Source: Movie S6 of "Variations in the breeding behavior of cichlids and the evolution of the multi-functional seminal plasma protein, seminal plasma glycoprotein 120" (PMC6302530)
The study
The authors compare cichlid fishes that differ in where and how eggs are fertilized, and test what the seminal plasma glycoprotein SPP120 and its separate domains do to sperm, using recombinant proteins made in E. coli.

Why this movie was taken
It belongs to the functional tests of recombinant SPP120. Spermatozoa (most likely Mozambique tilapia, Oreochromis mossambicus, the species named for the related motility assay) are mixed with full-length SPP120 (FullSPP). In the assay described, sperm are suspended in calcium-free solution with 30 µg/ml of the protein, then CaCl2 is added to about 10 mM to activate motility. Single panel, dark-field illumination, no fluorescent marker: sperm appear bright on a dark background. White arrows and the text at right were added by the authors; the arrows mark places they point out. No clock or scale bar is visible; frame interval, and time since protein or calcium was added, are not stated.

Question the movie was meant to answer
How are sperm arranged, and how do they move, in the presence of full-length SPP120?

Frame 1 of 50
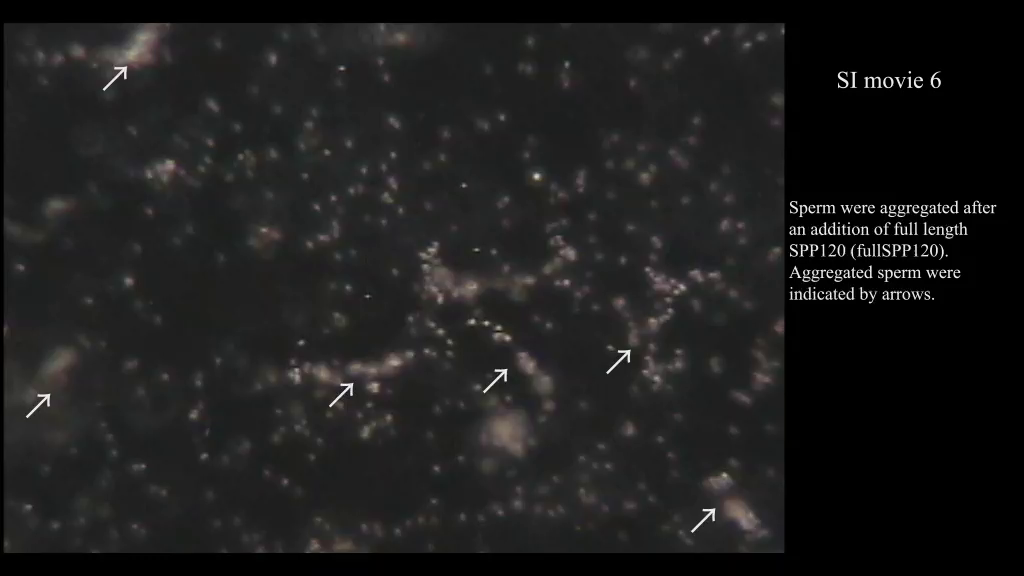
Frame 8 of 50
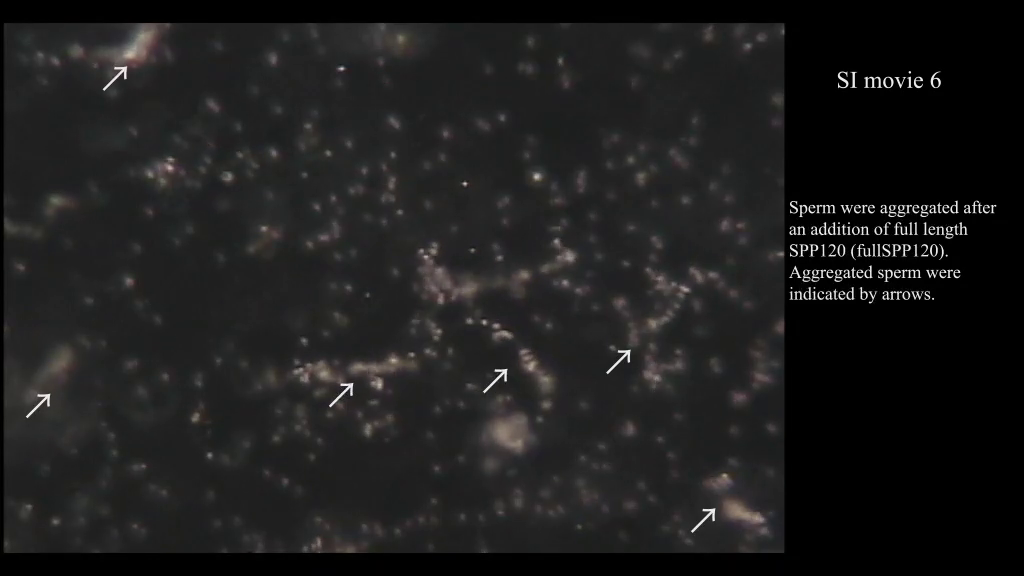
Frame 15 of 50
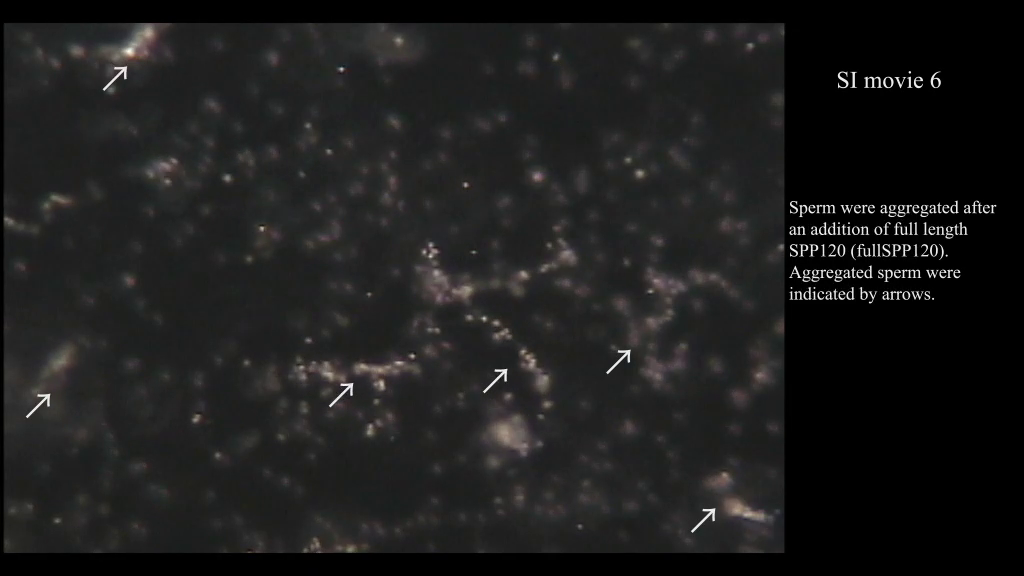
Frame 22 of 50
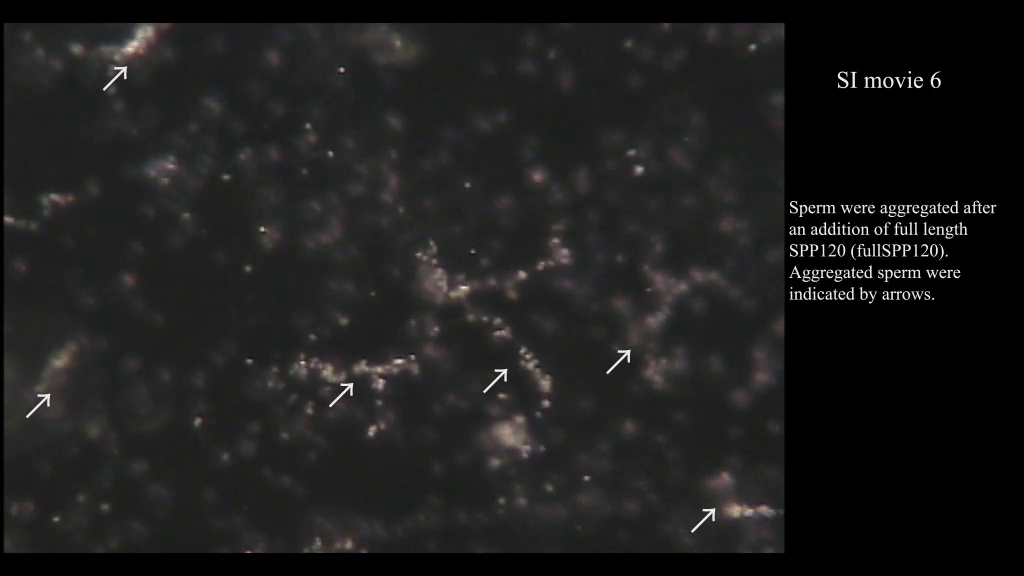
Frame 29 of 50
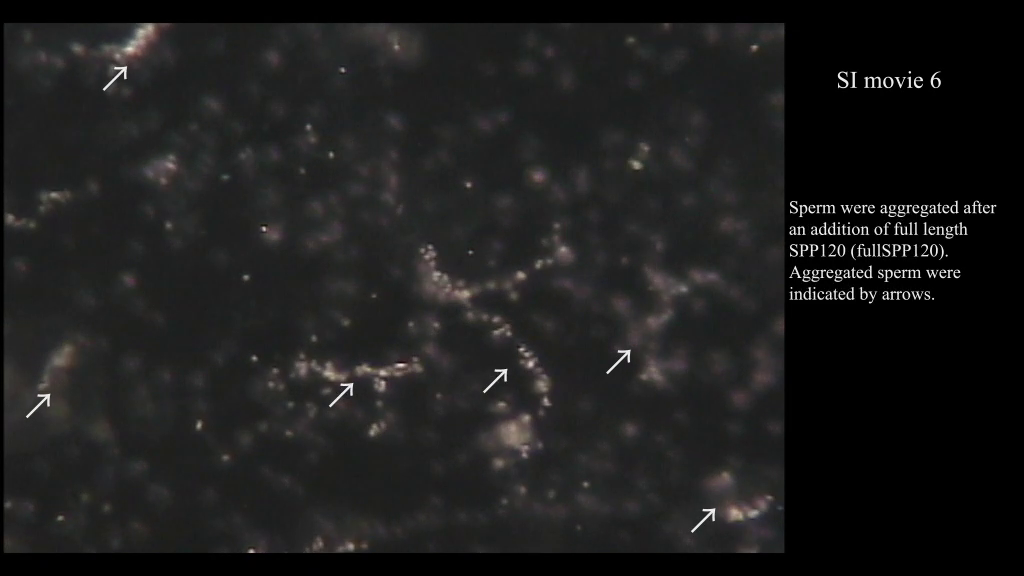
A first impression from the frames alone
Sperm heads in the chain are spaced like beads, so the link may be longer than direct head-to-head protein contact. Seen: many neighbouring heads in the curved chain are separated by dark gaps of a fraction of a head-width or more, most clearly in its upper part early in the movie, yet their order lasts through bending. Established: dark-field scatter usually makes small bright objects look at least as large as they are, so the true gaps should not be smaller than they appear. Inference: bridges of molecular length between touching heads would not readily leave optically resolvable gaps. The cells may be joined through unresolved flagella (head-to-tail or tail-to-tail), or strung along a micrometre-scale strand of polymerised SPP120 or other material. This would make SPP120 a strand-former or flagellum-binder rather than a simple head glue.

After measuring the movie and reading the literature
Three tethered cichlid sperm stay visibly spaced apart
In one chain of sperm clumped by a cichlid semen protein, three neighbouring heads stayed about one to two head-widths apart while moving together, so they are probably held by something not seen in the movie, but what it is was not tested.

When full-length SPP120 is mixed with sperm, most likely tilapia, the cells gather in branched, string-like clumps. The question was whether heads in one curved string are truly separated, and what that says about how they are joined. The second part cannot be answered here: no flagella are resolved, no protein is stained, and there is no protein-only field.

The gaps are real in the upper part of the string. An in-focus head looks about 4.9 px wide. Three successive heads sit 14.4 and 12.4 px apart, and both gaps measured between them are dark for about 5.5-9.6 px, roughly one to two head widths. The three heads travel upward together over 30 frames, with separations varying by about half a pixel, while a nearby head barely moves. They are very likely tethered. Loose pairs usually vary more (median 2.7 px), though about one in ten is as steady. Focus sweeps through the string and no hidden head comes into view in the gaps.

This does not describe the whole string. Lower down, once in focus, heads lie two or three abreast about 6 px apart. As focus leaves the upper beads their gaps also fill in. The string mixes packed clumps with stretched links. The widest break carries a faint line, above 95% but not 99% of other gaps; whether it exceeds the glow of the clumps at its ends depends on how that glow is estimated. It cannot be called a strand.

The protein lacking its N-terminal region (movie S8) gave one similar row of four heads, chosen by eye. Movie S5, also full-length protein, is equivocal. The N-terminal and buffer movies showed no obvious chains at overview scale, but were not measured and used different optics.

The reader's first inference, that these spaced heads are not simply stuck surface to surface, is reasonable, with the caution that a dim midpiece may fill part of a gap. The further step, strand-former or flagellum-binder instead of head glue, is open. It is also close to what the authors already propose: the vWD domain makes polymers, other parts bind sperm, and Fig 7c draws heads along a row of SPP120 with tails free. They do not report spacing or show a link.

Fibrous material holding cells is known: semen amyloids trap mammalian sperm. What remains new is a small detail in one chain, consistent with the published model. Staining SPP120 and flagella in fixed chains, with a protein-only control, would settle it.

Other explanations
1. Flagella bridge the gaps, head-to-tail or tail-to-tail (about 35%). For: flagella are many head lengths long (established) and unresolved here; a faint line in the widest break, if real, would suit one; the paper's far-Western shows SPP120 binding a Triton-soluble sperm fraction (text and Figure S7 caption), which could include flagellar membrane. Against: no evidence of which part binds; the cartoons leave tails free.
2. Unrelated strand, such as DNA from lysed sperm, mucus or debris (about 10%). For: hazy bands in S8. Against: authors report no aggregation with NofSPP, ProS2 or buffer. No stain or nuclease test.
3. Contact, with gaps filled by dim or out-of-focus heads or by dim midpieces (about 7%). Against: focus moves through the chain and no head appears in the A-B gap or the widest break (by eye). A dim midpiece could still narrow the true surface gap.
4. Chance alignment or sharpening (about 3%). Against: co-movement while a nearby head stays put; no median undershoot.

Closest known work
Nearest: PMC6302530 (opened; source): same movie and aggregates, and already proposes SPP120 polymers that bind sperm. Left as new: only that 2 gaps between 3 heads in one chain are resolvable and stable; the link is still unidentified.
PMC5487211 (opened in passages): semen amyloid fibrils bind, entrap and immobilise human and mouse sperm, on heads and tails; same idea of fibrous semen material holding sperm, different protein and animals, no spaced chain in the passages read.
PMC6053440 (opened in passages): red blood cells attach along ultra-large von Willebrand factor strings; analogous only, under flow; SPP120 shares just a vWD-type domain.
PMC3772061 (abstract only): ZP-domain proteins polymerise into filaments; no sperm chains.
Searches found no other paper on SPP120 strands or sperm spacing in fish milt; coverage is PMC titles and abstracts, and the earlier SPP120 papers (refs 8, 9) were not read.

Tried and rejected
Camera sharpening, saturation, field drift and hidden heads do not account for the A-B and B-C gaps. The faint line in the widest break was tested three ways: above flanks (for), against 192 other gaps (above the 95th but not the 99th percentile), against summed halo (for with a low halo estimate, against with the median one, which is contaminated by the chain itself). Verdict: suggestive only. In-focus A-B gap minimum is 0-8 levels above flank, as halos would give, so no link is seen there. Nearest-neighbour histograms did not separate bound from free heads. A check returned no output and was replaced by a check. No micrometre scale: no scale bar, and no tilapia head size found. Not run: gap measurement on every neighbour in the chain, and quantified chain search in S5, S7 and S9. Cannot be run here: protein stain, flagellar stain, protein-only field.

